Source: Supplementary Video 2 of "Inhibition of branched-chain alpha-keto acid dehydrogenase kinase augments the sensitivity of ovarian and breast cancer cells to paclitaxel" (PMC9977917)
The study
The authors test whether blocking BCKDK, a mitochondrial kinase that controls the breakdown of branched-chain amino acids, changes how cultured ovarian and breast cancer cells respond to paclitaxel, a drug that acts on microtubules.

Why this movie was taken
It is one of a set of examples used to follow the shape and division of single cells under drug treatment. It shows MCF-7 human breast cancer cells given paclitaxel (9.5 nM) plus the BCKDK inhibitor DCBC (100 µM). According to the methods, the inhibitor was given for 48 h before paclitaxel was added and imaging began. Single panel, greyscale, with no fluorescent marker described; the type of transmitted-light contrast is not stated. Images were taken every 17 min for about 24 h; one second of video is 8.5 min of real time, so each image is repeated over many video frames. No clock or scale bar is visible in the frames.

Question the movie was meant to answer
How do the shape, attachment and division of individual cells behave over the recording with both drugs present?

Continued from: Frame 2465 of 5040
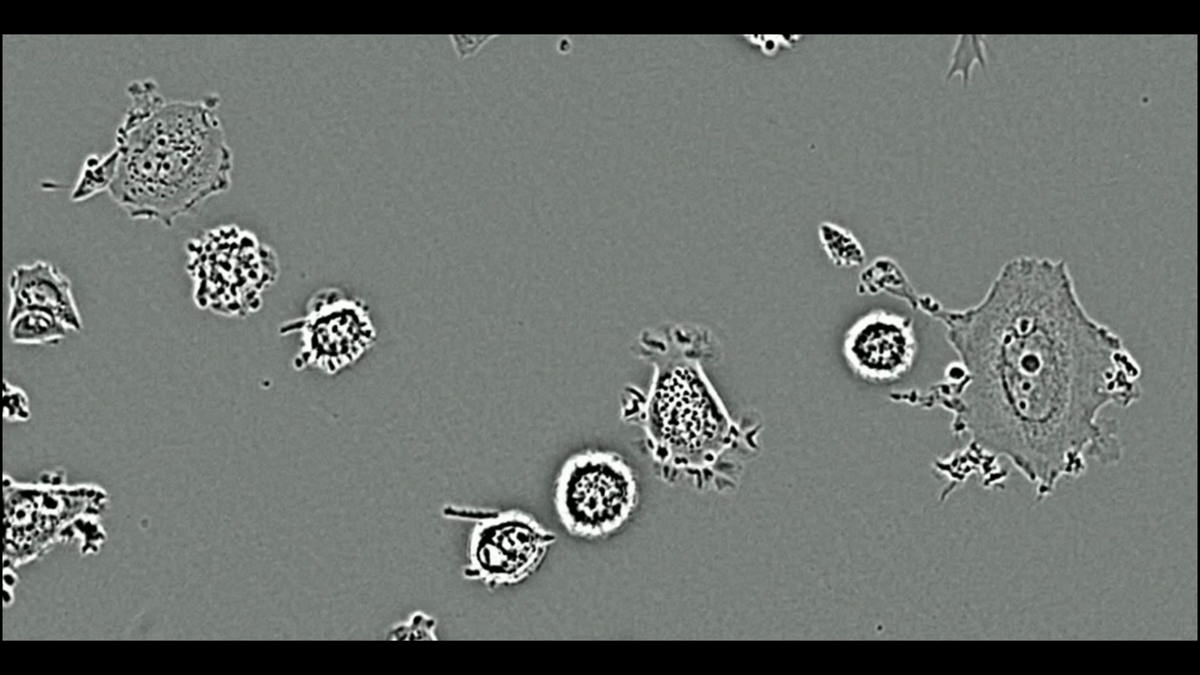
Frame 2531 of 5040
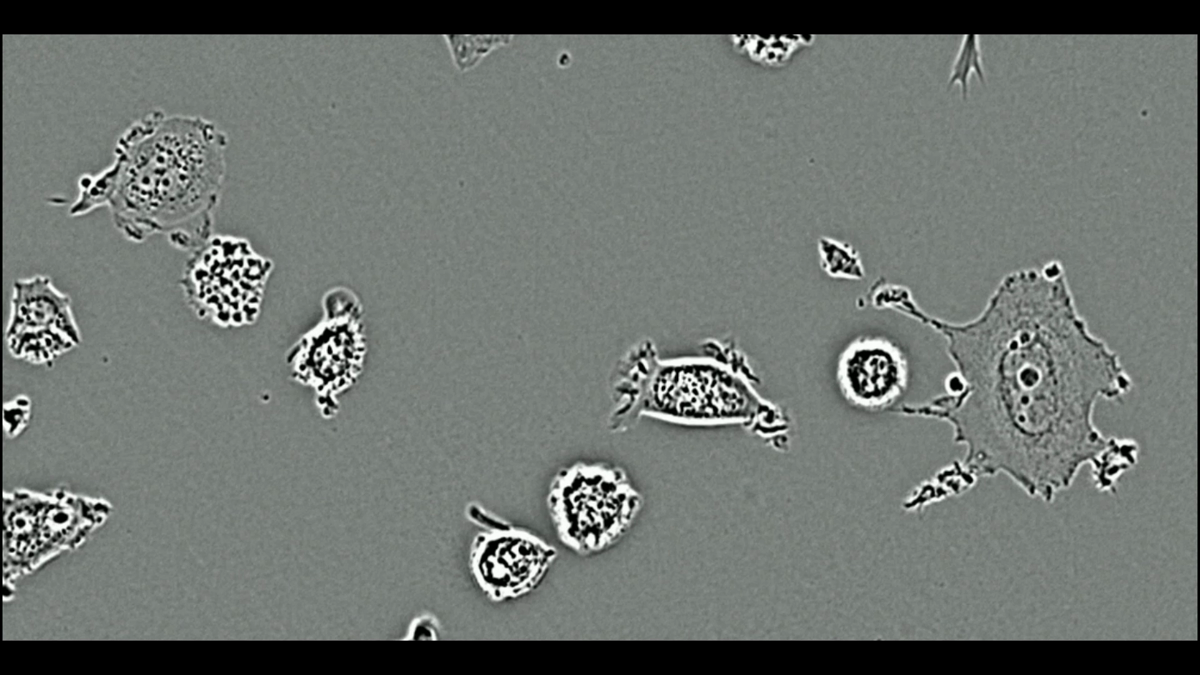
The suspected mitotic cell changes its surface for the first time since rounding, after roughly six and a half hours. Within one sampling step its smooth edge becomes lumpy, with small blebs all round and a thin uneven rim on one side, while it stays in place and shows no furrow. The cortex has probably become unevenly contractile. This could mark mitotic exit without division (slippage) or the start of apoptosis; in other cells, exit blebbing also accompanies respreading. One time point cannot separate these, and no chromosomes are clear.

The angular cell turns its long axis by about a right angle and moves away again, its two taut sides running between ruffled ends, so its reversals continue.

The lower cell loses its short second rod, and its long one swings upward and looks shorter, so these extensions are less stable than I suggested. The compact granular cell drops its rods, elongates and forms a rounded lobe. The upper-left cell spreads a lamella onto its knobbly neighbour.

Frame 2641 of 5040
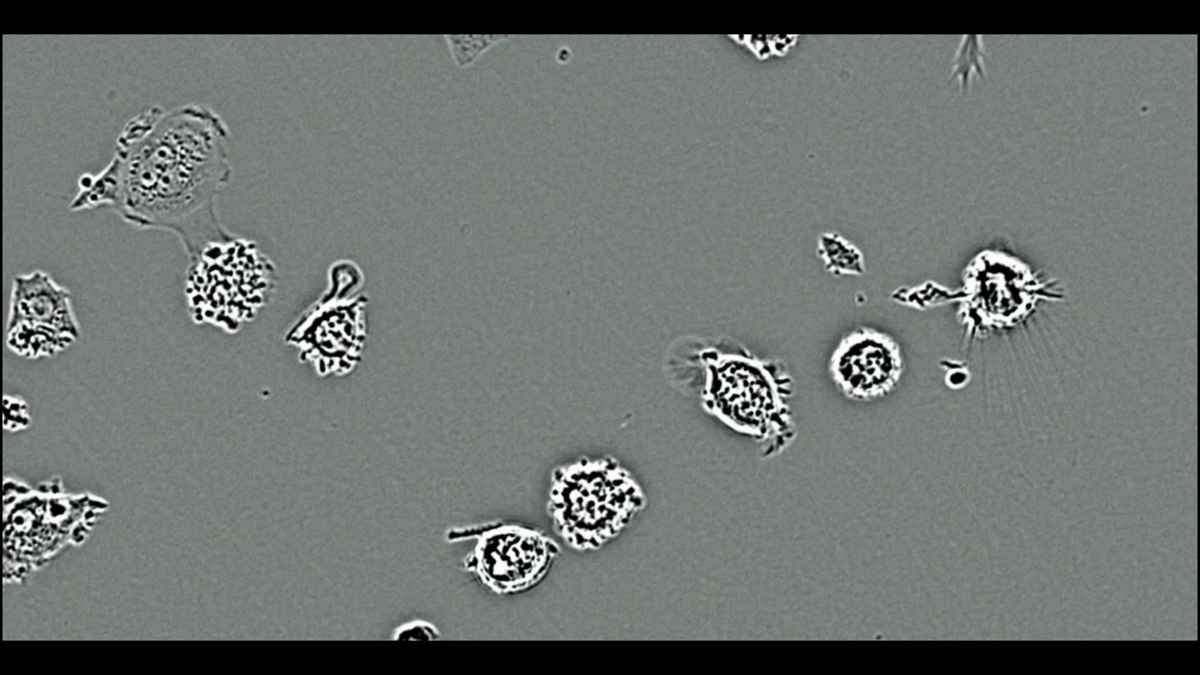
The elongated cell, flat with an intact interphase nucleus throughout, gives up almost all its spread area in one sampling step and becomes a ragged, refractile round body. Its lower adhesions fail most completely: it collapses toward its upper end, trailing long, straight retraction fibres across the ground it covered. It also drops the small round body it had taken from the blebbed round cell and carried on its edge. One arm stays attached. This could be mitotic rounding, since the central cell rounded just as fast, also with a nucleolus visible one step before. However, the off-centre collapse and rough edge also fit sudden contractile detachment or early death; in other cells, interphase cells that lose part of their adhesion round up along nearly the same path and leave similar fibres (PMC10165398). No chromosomes are clear, so its next shape will matter.

The suspected mitotic cell has become knobblier all round, still without a furrow, so its blebbing is sustained, but slippage and death remain unresolved.

The angular cell shortens and moves toward the blebbed round cell, yet fans a lamella behind it. The lower cell's rod swings sideways at full length, so its apparent shortening was probably tilt. The compact granular cell's lobe becomes a knob on a narrow stalk.

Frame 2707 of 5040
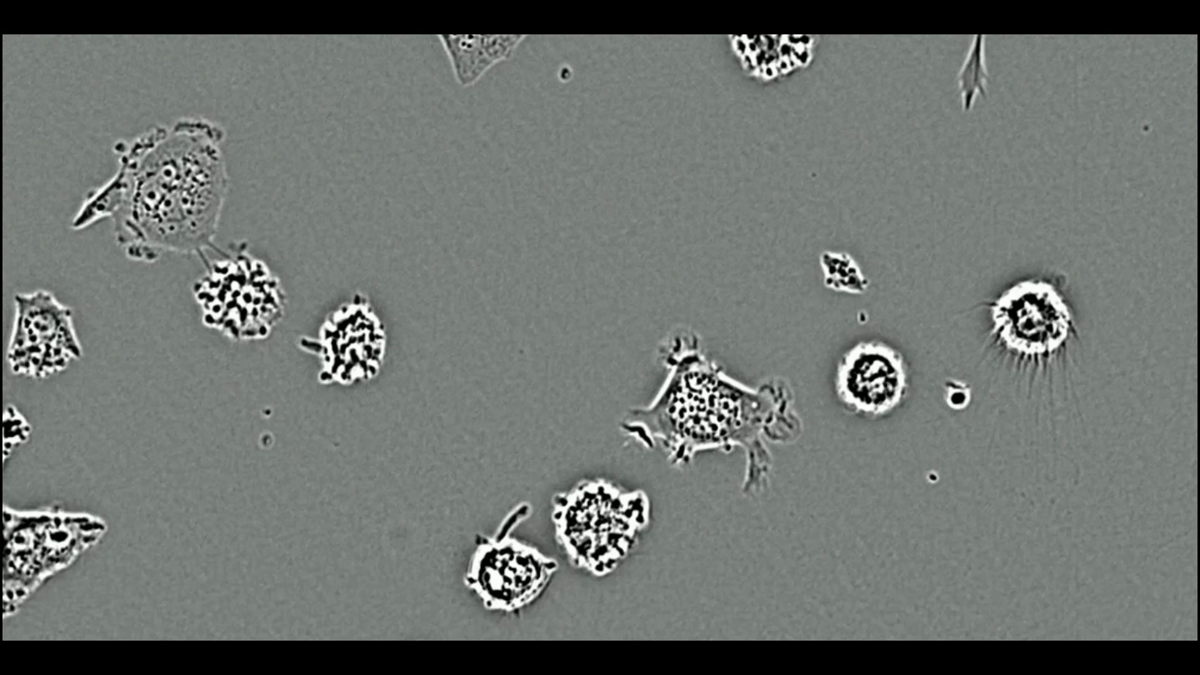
The elongated cell finishes rounding, and mitotic entry now looks likelier than the early death or detachment I left open. It first withdraws its remaining arm and side processes while showing a few small blebs and pointed corners. One sampling step later it is a smoother, strongly refractile sphere moored by radial retraction fibres. This resembles the central cell's rounding and suggests that cortical tension has evened out as adhesions were released. Chromosomes are still not clear, so division or respreading must decide.

The central cell, in contrast, stays coarsely blebbed and becomes more angular, with a lobe at one corner. It has no furrow and no convincing lamella, so slippage and death remain unresolved.

The angular cell narrows into a bar, then spreads several ruffled arms with taut, concave edges between them, again building competing fronts. The compact granular cell resorbs its stalked knob, leaving a short rod. The upper-left cell's broad bridge to its knobbly neighbour thins to strands. The lower cell's rod pivots upright again.

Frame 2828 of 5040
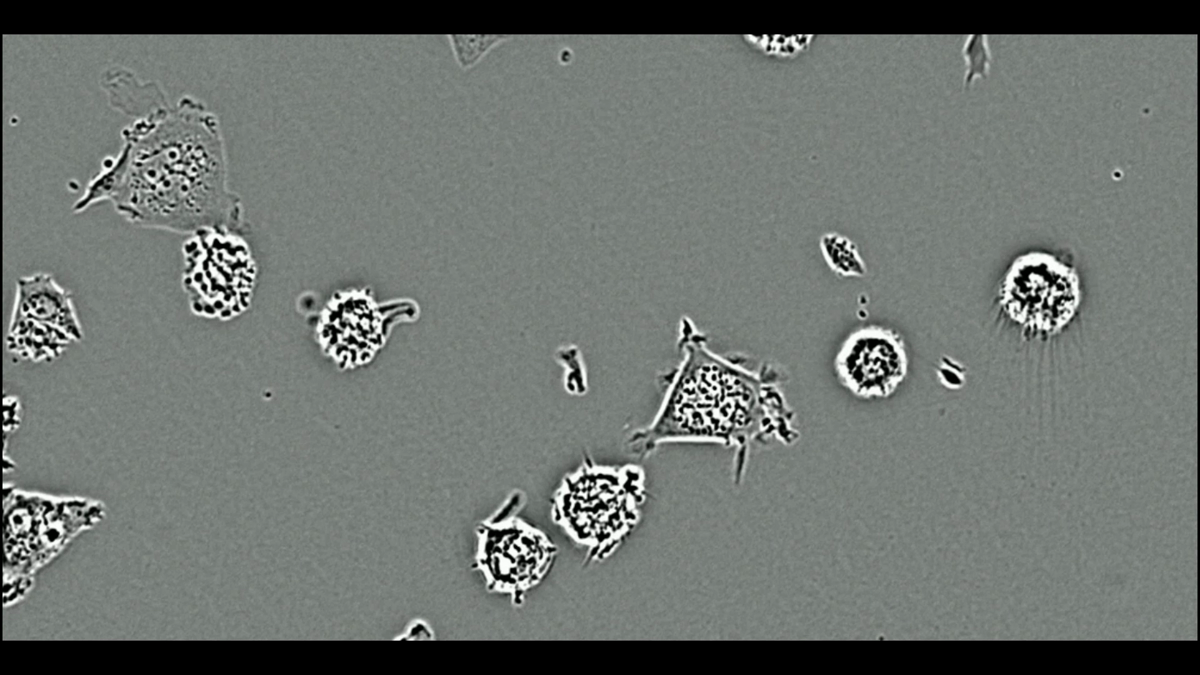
The recently elongated cell stays rounded and now looks evenly spherical, still consistent with mitosis. About 70 minutes after collapsing it is strongly refractile, unchanged in size, and held mainly by long retraction fibres on one side, most others having gone. It has no furrow or clear chromosome plate, but this is too early to call it arrested.

The central cell has still not divided, roughly eight hours after rounding. Its coarse blebs persist, its outline becomes rounder again, and fine spikes and short rods sprout at opposite sides. These could be attempts to reattach, or stiff microtubule-filled extensions like those suspected in the lower cell. They show continued surface remodelling but do not separate slippage from early death.

The compact granular cell extends a long, hooked process within one sampling step, with a rounded bleb opposite, so its extensions can bend. The angular cell resorbs its lower arm's ruffles into a narrow spike and draws taut edges between its corners, hardly advancing. The upper-left cell fans out a thin lamella and replaces the strands to its knobbly neighbour with close contact.

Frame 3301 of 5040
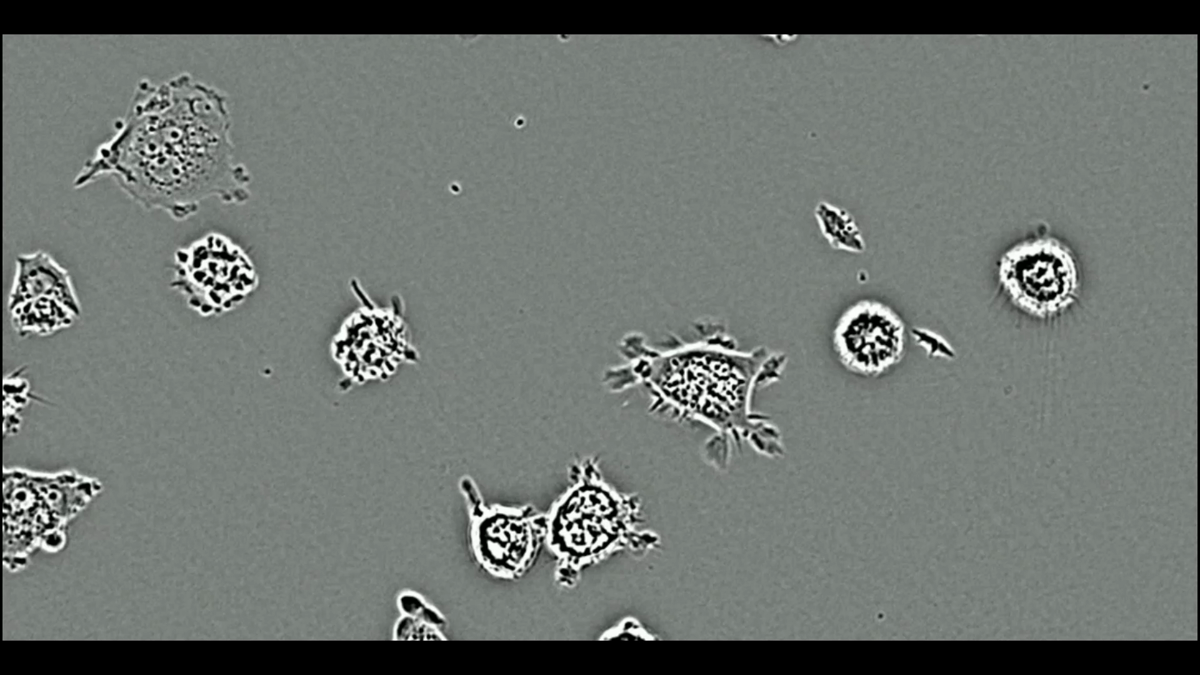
The central cell still has not divided, more than ten hours after rounding, but it is now putting out lobes and rebuilding attachments, which leans weakly toward mitotic slippage over early death. Its blebs first swell at opposite ends; a spiky satellite lobe, clearly smaller than the main body, then rises beside it, with strands reaching the lower cell. The cell takes this satellite back: over about an hour the lobe moves up against the main body, joins it on a broad front and is absorbed, leaving one rounded body with splayed, ruffled processes. This may be a failed cleavage that regressed or only cortical lobing; no clear nuclei decide it.

The formerly elongated cell stays rounded and undivided nearly three and a half hours after collapsing, making a paclitaxel-induced mitotic delay likely, though chromosomes remain unclear.

The angular cell contracts and touches the central cell, then respreads, withdraws and swings its axis, repeating its earlier reversals. The upper-left cell drops its long lamella and its knobbly contact but stays flat. The lower cell loses its rod, then has a long one again, while the granular cell's hook curls and gives way to straight rods. These extensions are evidently dynamic, not permanently stiff.

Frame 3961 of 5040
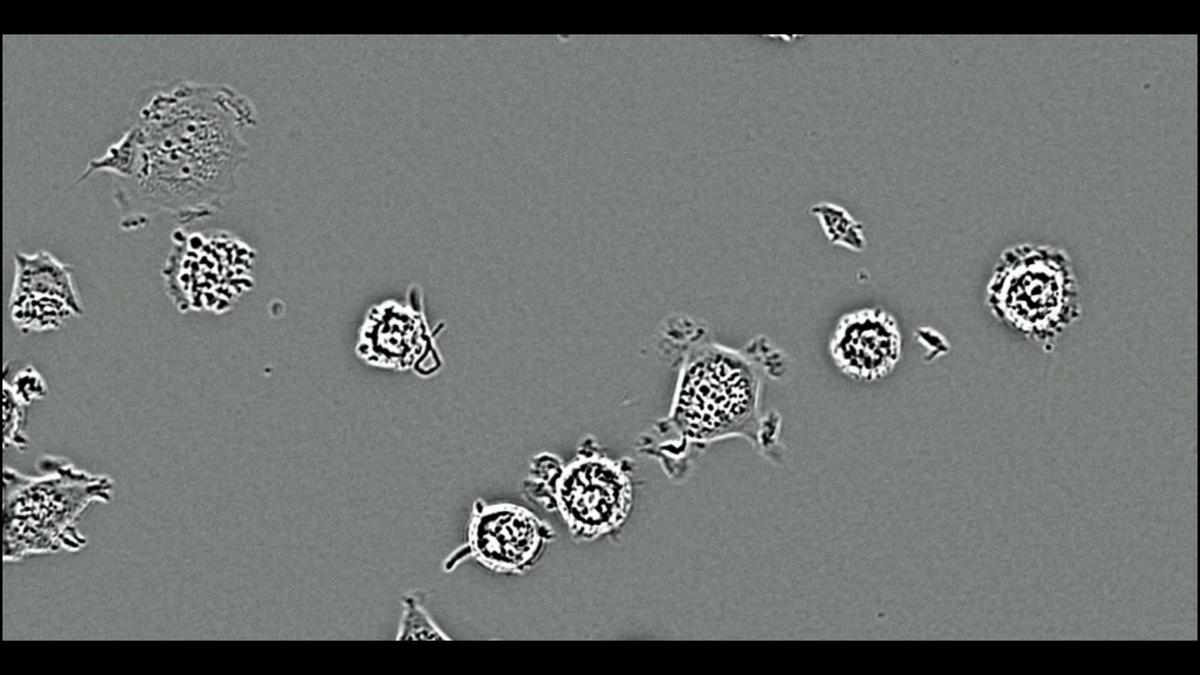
The formerly elongated cell enters the blebbing phase that the central cell reached earlier, suggesting a shared sequence of rounding, a long undivided hold, then an unstable cortex. Small blebs appear on one side early in this interval, a little under four hours after its collapse, and cover most of the surface over the next hour and a half, while long retraction fibres still moor it on one side. It has no furrow; slippage or early death could each follow a paclitaxel-delayed mitosis, and DCBC's share remains unknown.

The central cell, undivided nearly 14 hours after rounding, does not complete its reattachment. It sends out processes all round, withdraws nearly all, becomes spherical, then regrows rods and a blebby lobe. Its processes therefore do not lead to respreading here, which leaves slippage and slow death equally open.

The compact granular cell's rods give way to a looped process, so any microtubule bundles inside can bend sharply. The angular cell keeps building competing fronts around taut edges. The upper-left cell extends and retracts a long thin lamella but remains flat, so the failing attachment is selective.

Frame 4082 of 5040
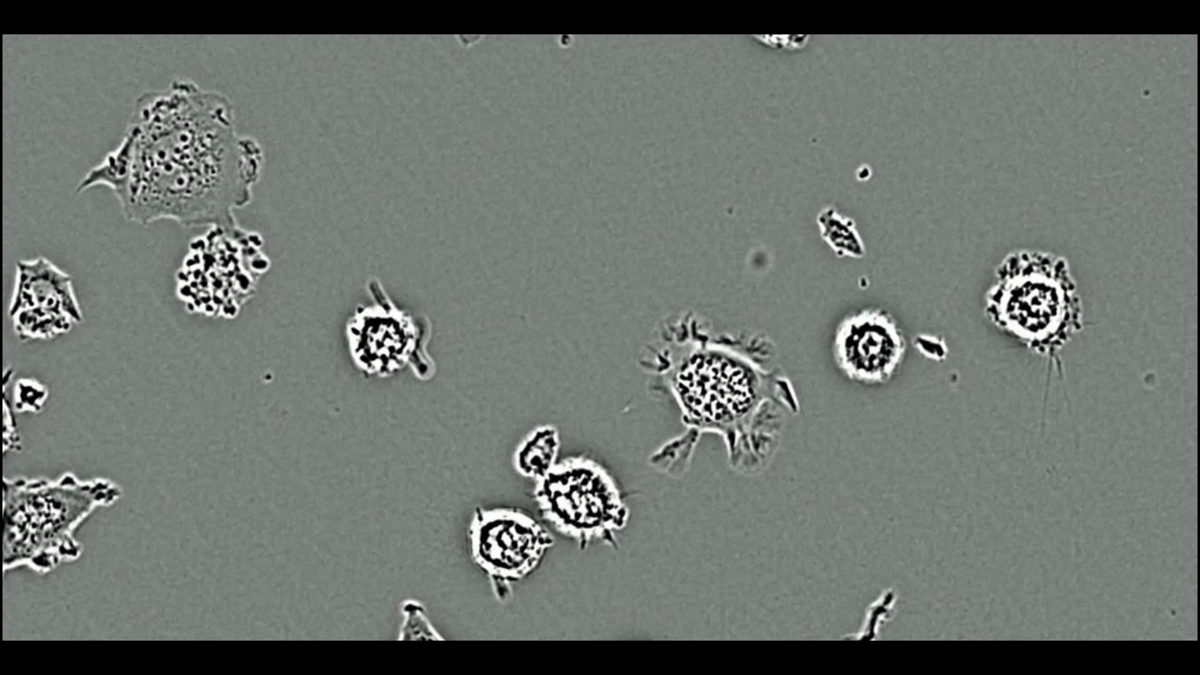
The central cell, about 14 hours after rounding and still without two equal daughters, now pinches part of itself into a distinct satellite. Within one sampling step its ragged lobe lifts into a smaller, refractile body joined by a narrow neck, while the main body becomes oval and grows short spikes on the opposite side. Uneven cortical contraction probably squeezed cytoplasm into this lobe. A displaced, failed cleavage could also make one, but no nuclei are clear in either part. The cell took a similar satellite back earlier, so separation is not assured.

The formerly elongated cell keeps blebbing and does not divide. Its bleb fringe begins to reach further on the side away from its long, straight retraction fibres, so it is starting to cover slightly more ground.

The angular cell replaces its four ruffled corners with a near-complete ring of fans and arms, again spreading without a single leading edge. The compact granular cell's loop becomes a swollen-tipped process beside a straight rod, and the lower cell's rod swings downward. After that single step the rest is a held exposure.

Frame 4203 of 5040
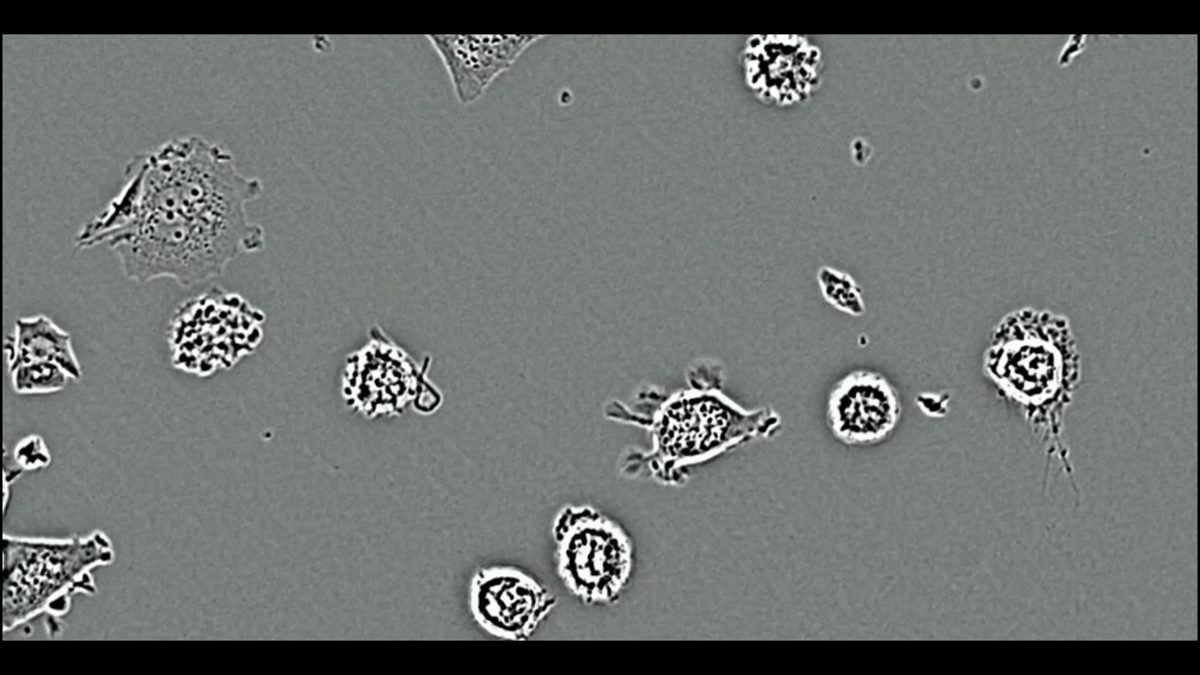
The central cell takes its satellite back instead of separating it, so this was probably cortical lobing rather than a completed cleavage. Within one sampling step the narrow neck is gone and the lobe sits broadly on the main body. Spikes then appear on both flanks and are lost, leaving a smoother oval with a ragged cap. Cytoplasm may simply flow back as local contraction relaxes, though a regressing furrow could look similar.

The formerly elongated cell becomes lopsided and covers about a sixth more ground over these 50 minutes. Its bleb fringe broadens on the side away from the long retraction fibres, while small beads of cytoplasm spread along the fibres themselves and thicken them into a tapered tail. In other cells, such fibres keep a memory of the old footprint and guide respreading, so the tail tilts slightly towards slippage, but no flat lamella or nucleus is clear.

The angular cell draws in its ring of fans, briefly rounds up, then sends a tapered arm towards the blebbed round cell with ruffles opposite, so it recovers quickly from contraction. The granular cell's process curls into a loop, the lower cell loses its long rod, and the upper-left cell remains flat.

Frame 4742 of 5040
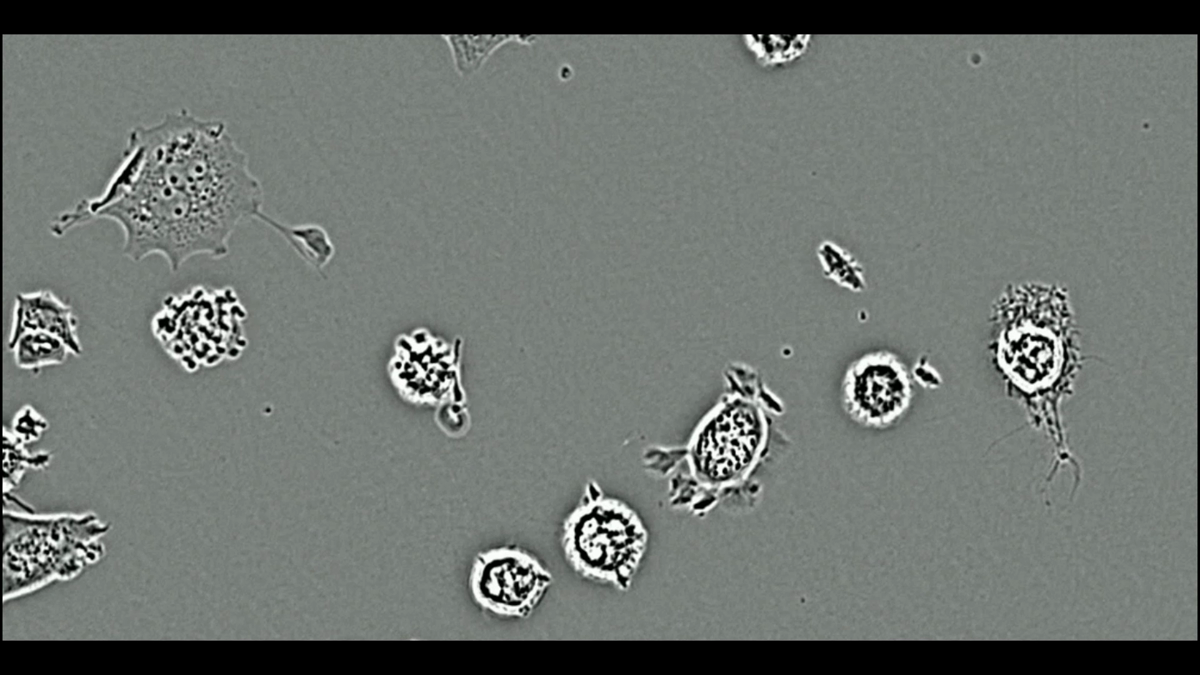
The formerly elongated cell now looks more like a cell respreading than a dying one, about ten hours after it collapsed and still undivided. Over these two and a half hours its granular fringe flattens and broadens on one side, while opposite it a tapered tail persists and its tip branches; the area it covers grows by roughly another tenth. This strengthens the case for mitotic slippage, but no nucleus is clear.

The central cell, about 17 hours after rounding, stays round and undivided. Its ragged cap disappears and short lobes and spikes come and go, so its cortex is active without building a stable lamella.

The angular cell pulls in most of its arms and stays compact for two successive images, keeping a large bleb and a few short tufts. It then fans out ruffles and turns its axis, so this was contraction rather than mitosis.

The upper-left cell extends a broad lamella that withdraws into a thin stalk with a paddle-shaped tip, probably held by remaining adhesions. The compact granular cell's loop uncurls into long, hooked rods, then shortens to a rod with a swollen end beside coarser blebs.

